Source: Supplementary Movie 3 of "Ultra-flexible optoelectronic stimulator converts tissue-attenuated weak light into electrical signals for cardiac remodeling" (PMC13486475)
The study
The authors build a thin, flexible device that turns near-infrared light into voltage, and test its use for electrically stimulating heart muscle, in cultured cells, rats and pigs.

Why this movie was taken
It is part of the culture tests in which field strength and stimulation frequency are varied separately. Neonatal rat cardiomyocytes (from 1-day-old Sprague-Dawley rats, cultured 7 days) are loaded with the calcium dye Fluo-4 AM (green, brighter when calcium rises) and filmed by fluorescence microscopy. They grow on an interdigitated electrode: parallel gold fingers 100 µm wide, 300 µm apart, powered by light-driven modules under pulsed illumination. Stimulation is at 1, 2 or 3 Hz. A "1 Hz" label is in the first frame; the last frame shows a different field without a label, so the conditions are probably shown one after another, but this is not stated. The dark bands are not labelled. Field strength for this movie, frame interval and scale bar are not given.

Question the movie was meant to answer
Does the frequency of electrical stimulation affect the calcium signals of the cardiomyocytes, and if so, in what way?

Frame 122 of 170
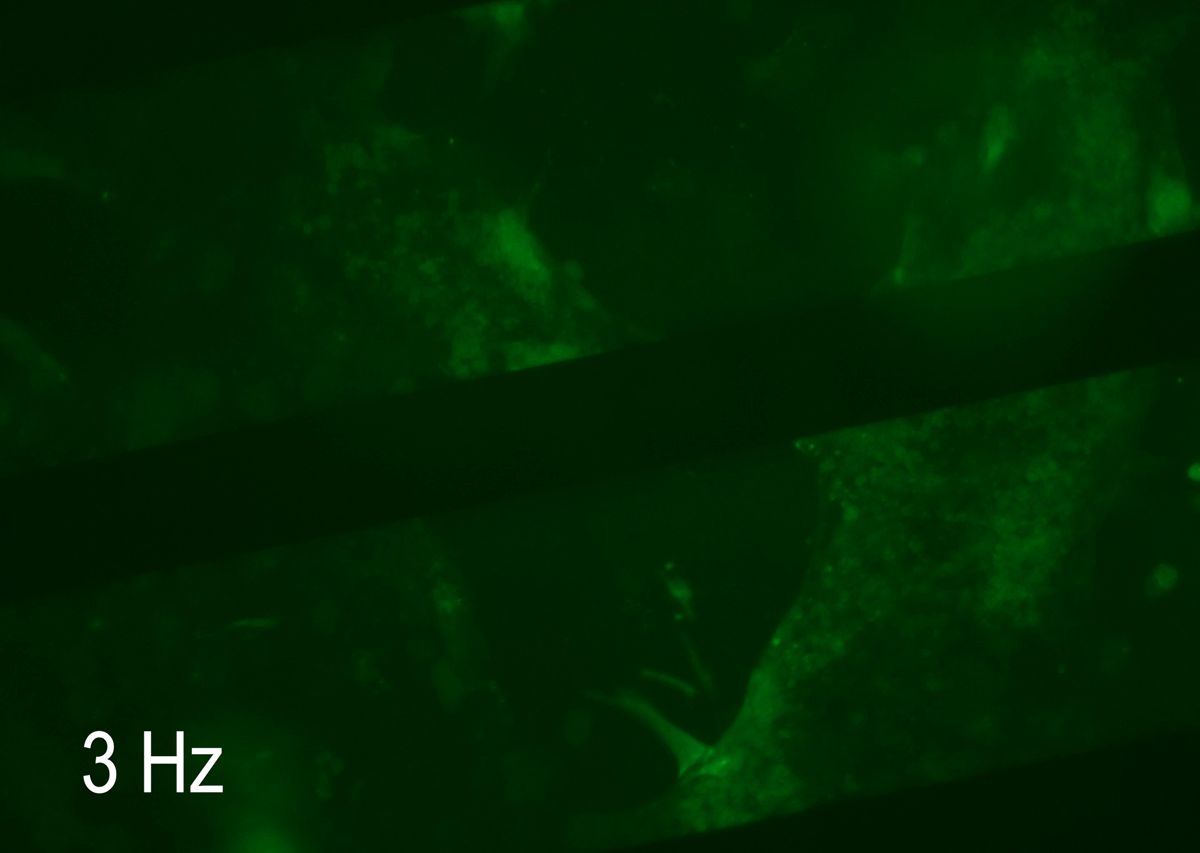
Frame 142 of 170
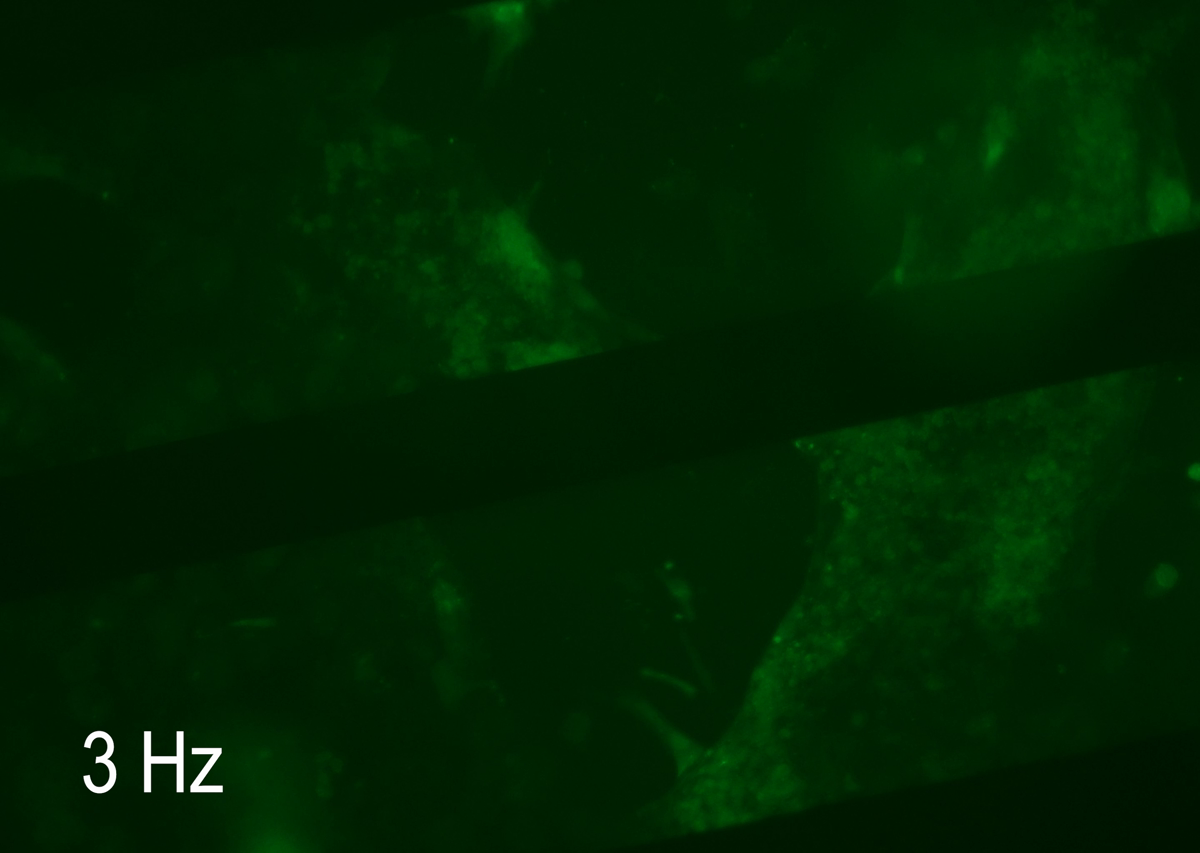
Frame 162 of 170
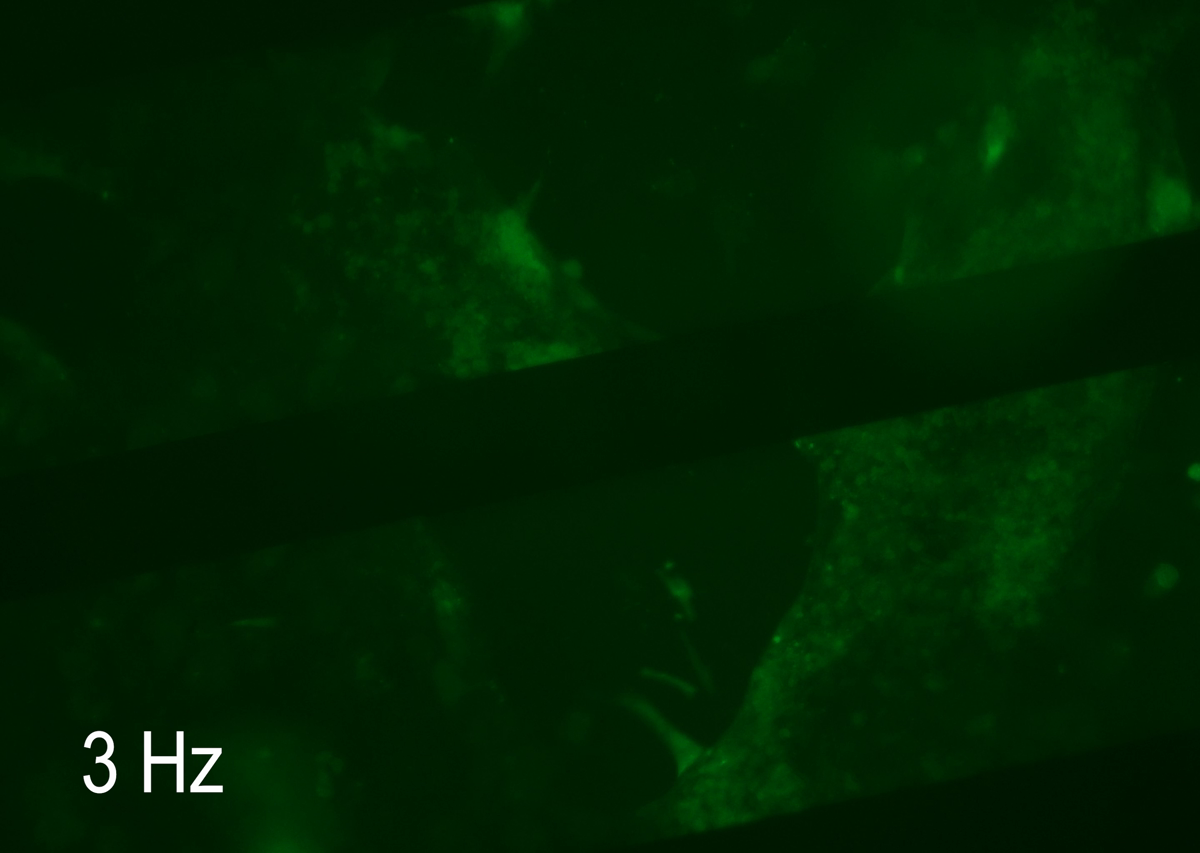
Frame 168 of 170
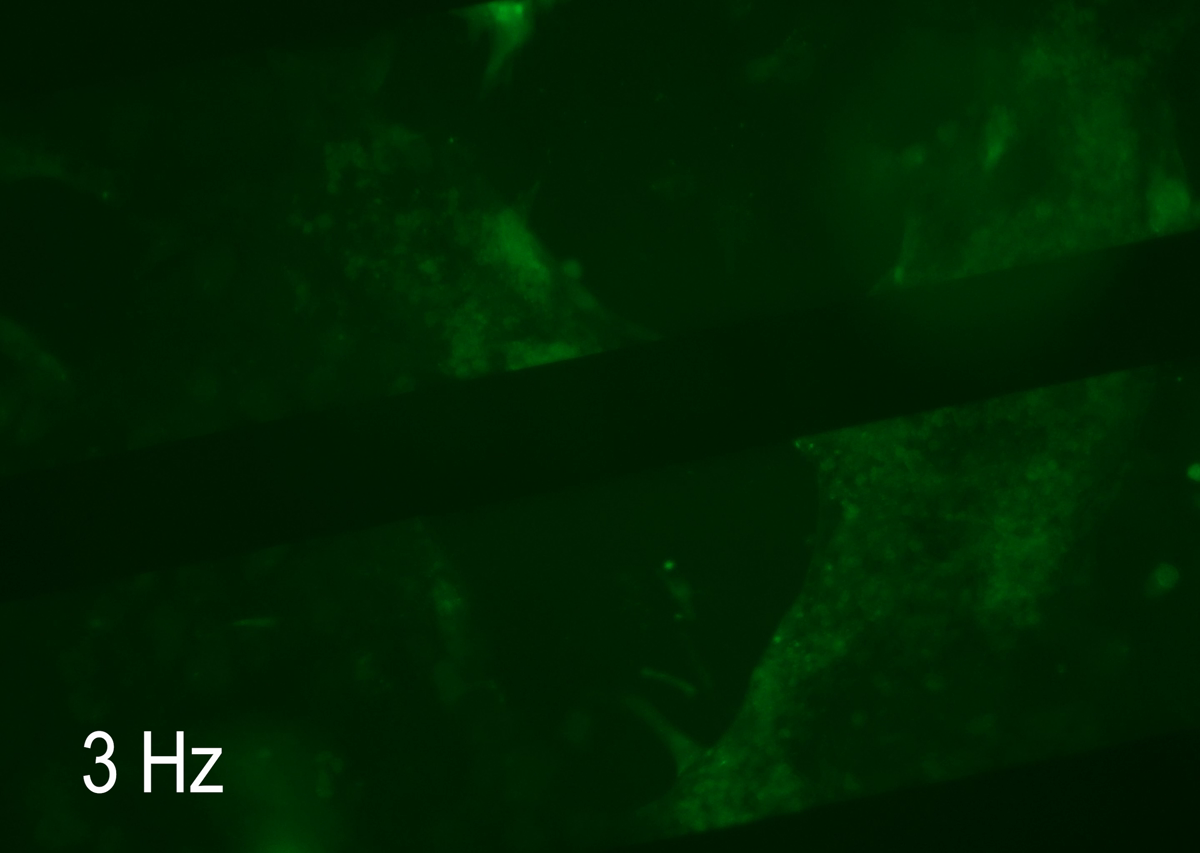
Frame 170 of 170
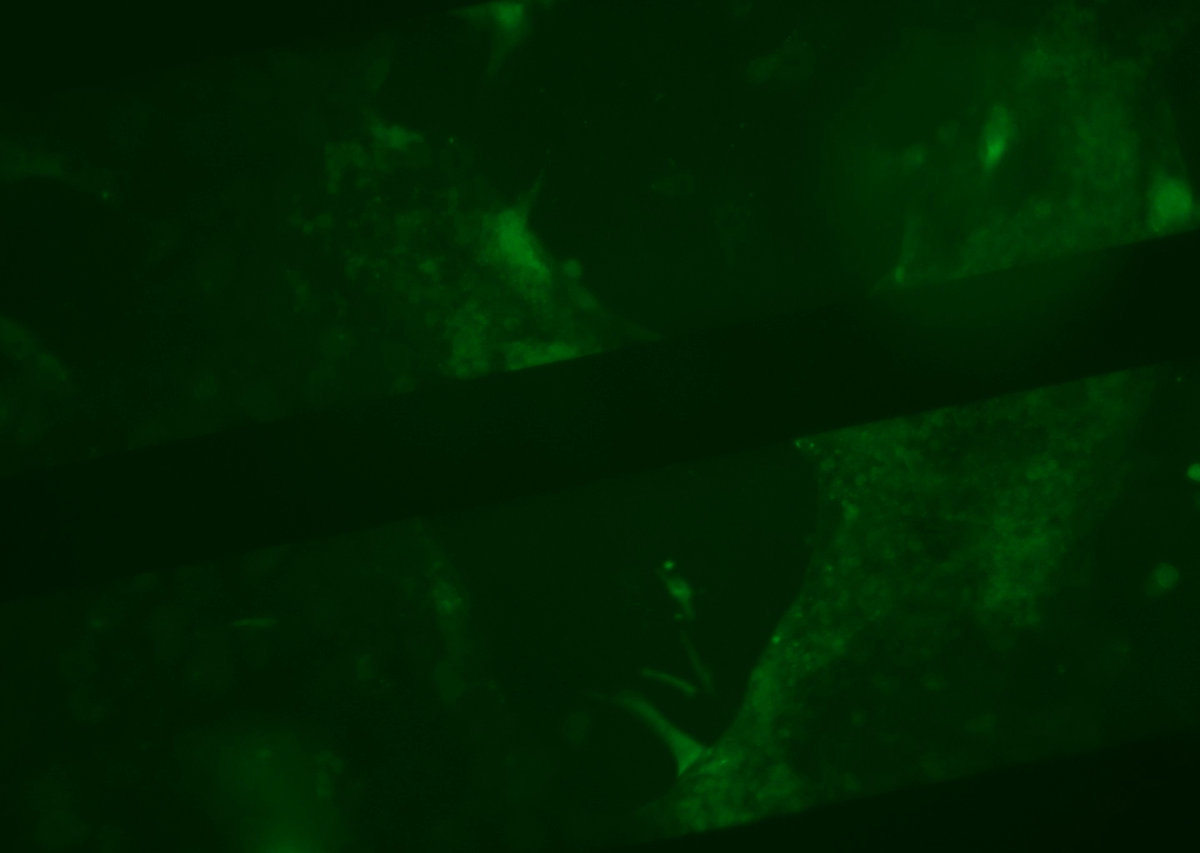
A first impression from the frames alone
One myocyte fires at exactly half its neighbours' rate under 3 Hz. Seen: the edge cell peaks near 126, 134, 144, 152, 160 and 168. That is five intervals in 42 frames, or 8.4 each. The strand group runs from 128 to 170 in ten intervals, or 4.2 each, so the ratio is 2.0 within one exposure over the whole clip. My notes said the cell always fires in the others' low phase, and that is wrong: at 144 and 152 it shares an exposure with strand peaks. The two slip against the two-frame exposures at different moments, which a fixed sub-exposure delay would produce. Known: a paced myocyte that recovers too slowly answers every second stimulus. Inference: 2:1 response to shared pacing, or 2:1 block at its junction with faster cells. A spontaneous rhythm matching half the rate by chance is less likely but possible.

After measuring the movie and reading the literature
Half-rate heart cell, cause not settled
In the clip labelled 3 Hz, one of twelve active heart-cell regions gives a calcium pulse once for every two pulses of the other eleven, but those eleven beat only about 1.2 times a second, so this is not a cell skipping every second electrical pulse while the others follow.

The test that would settle the cause, the same cell with pacing off or with a pulse marker, cannot be run on this file. What follows is one cell, six pulses, one clip.

Seen: of 12 active regions in the field labelled 3 Hz, 11 share a fast rhythm and 1, a bright cell at the upper finger's edge, pulses half as often. Its peaks fall at frames 126, 134, 142/144, 152, 160 and 168. The rate ratio is 1.98-2.01, limits 1.96-2.04. The bare electrode shows only smooth fading, so this is no lamp or splice effect.

The proposed meaning, a slow cell missing alternate 3 Hz stimuli while its neighbours follow, fails at its first step. The paper's Fig. S14b plots three regions of this field, and all three show about 12 peaks in 10 s. On that axis the neighbours beat at about 1.18 Hz and the edge cell at about 0.59 Hz. The 1 and 2 Hz fields, at about 0.6 and 0.8 Hz, do not match pacing either. Cultures at 0 V beat together unaided. Whether the device shifts an intrinsic rhythm is untested by this movie, since each condition is a different field.

Timing also speaks against a shared stimulus: the edge pulse comes 0.50-0.54 s after four neighbour regions and 0.66 s after the fork. The 'fixed sub-exposure delay' is wrong; the first reader's discarded impression of opposite phase was closer.

The likeliest account, at 55%, is an isolated myocyte with its own slow rhythm. A cluster in the 1 Hz field runs at a ratio of about 2.2-2.3 to nearby cells, though on three peaks. Isolated mouse cardiomyocytes have intervals of 0.12-5.3 s, and unconnected pairs beat independently. 

Evidence against it is real. The ratio is close to 2, the intervals vary by only 2.4%, phase holds to about 0.1 cycle, and 0 V, 15 and 32 V/cm fields in Movie 2 each share one beat. Dim cells could bridge the gap. Locking to the neighbours, 30%, therefore remains open. The nearest opened paper, on grafts beside host heart, already describes 2:1 coupling and 2:1 responses near 3 Hz, and tells locking from coincidence by short constant delay. 

The movie seems to drop every second image, and the edge cell is not in Fig. S14b. An alias at 1.91 Hz is only weakly tested; at 3.1 Hz it would need an 80 ms pulse against 0.32-0.36 s in neighbours. The finding is real but ordinary, so interest is low.

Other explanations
(1) Genuine 2:1 locking to the neighbours, by a weak junction or by electrotonic, mechanical or field coupling: about 30%. For: ratio 1.99, near-constant phase, regular intervals. Against: the 0.5 s delay, no visible bridge, only six slow beats. 
(2) 2:1 failure to shared 3 Hz pacing, as proposed: about 5%. It needs neighbours following at 3 Hz; 0 of 3 plotted regions do, with about 12 peaks in 10 s. If the time axis is wrong, the fields' rates of 0.24-0.26 : 0.32 : 0.475 are still not 1:2:3. The 2 and 3 Hz fields alone are near 2:3, so a wrong time scale with an uncaptured 1 Hz field is not strictly excluded. 
(3) Aliasing of the edge cell (truly 1.91 or about 3.1 Hz): about 8%. The fold is nearly symmetric (trough-to-peak 0.48), so the test against 1.91 Hz came out weak. At 3.1 Hz the half-width would be about 80 ms against 0.32-0.36 s in neighbours; unaliased it is 0.42 s. 
(4) Artefact of focus, bleaching, motion or splice: under 2%. Electrode trace smooth; body and tip share peaks.

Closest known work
Nearest: PMC12477673 (opened), human engineered heart tissue in rabbit heart. Same: slower cardiac partner beside a faster one, ratios 2:1 to 4:1, and some tissues responding 2:1 to stimulation at 2.9-3.3 Hz. It separates entrained from independent pairs by short constant delay (about 89 ms) versus drift; modelled field coupling failed at 100 µm. Differs: tissue grafts, long traces. Left as new here: only the setting (a rat myocyte in a light-driven culture), with six beats and no proof of locking. 
PMC3123623 (opened): two unconnected cardiomyocytes from one tissue beat independently until bridged by a fibroblast; no pacing. 
PMC8178324 (opened): isolated mouse cardiomyocytes have intervals of 0.12-5.3 s; the edge cell's 1.69 s falls inside. 
PMC5797104 (opened for search words without match; abstract): theory of mechanically entrained myocytes.

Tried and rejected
Skipped beats: the fold is flat there, and residuals between fitted peaks are within 0.03 of baseline for 8 of 9 exposures against a peak of 1.0; the ninth (0.08, exposure 16) lies on the tail of a peak. Fold asymmetry against aliasing: useful for neighbours, weak for the edge cell. 1 Hz cluster as a second 2:1 case: one-harmonic ranges 0.107-0.119 against 0.249-0.261 exclude 2.0 for its nearest regular neighbour, but irregular neighbours and three peaks limit it. Neighbour regions differ slightly among themselves (fork 0.470, sheet 0.477) and the edge cell's phase drifts in opposite directions against them (0.82 to 0.73; 0.57 to 0.63), so 'constant phase' holds only to about 0.1 cycle. Movie 1: about six file frames per exposure, too coarse. Some two-harmonic fits in the 1 and 2 Hz fields jumped to multiples and were not used.

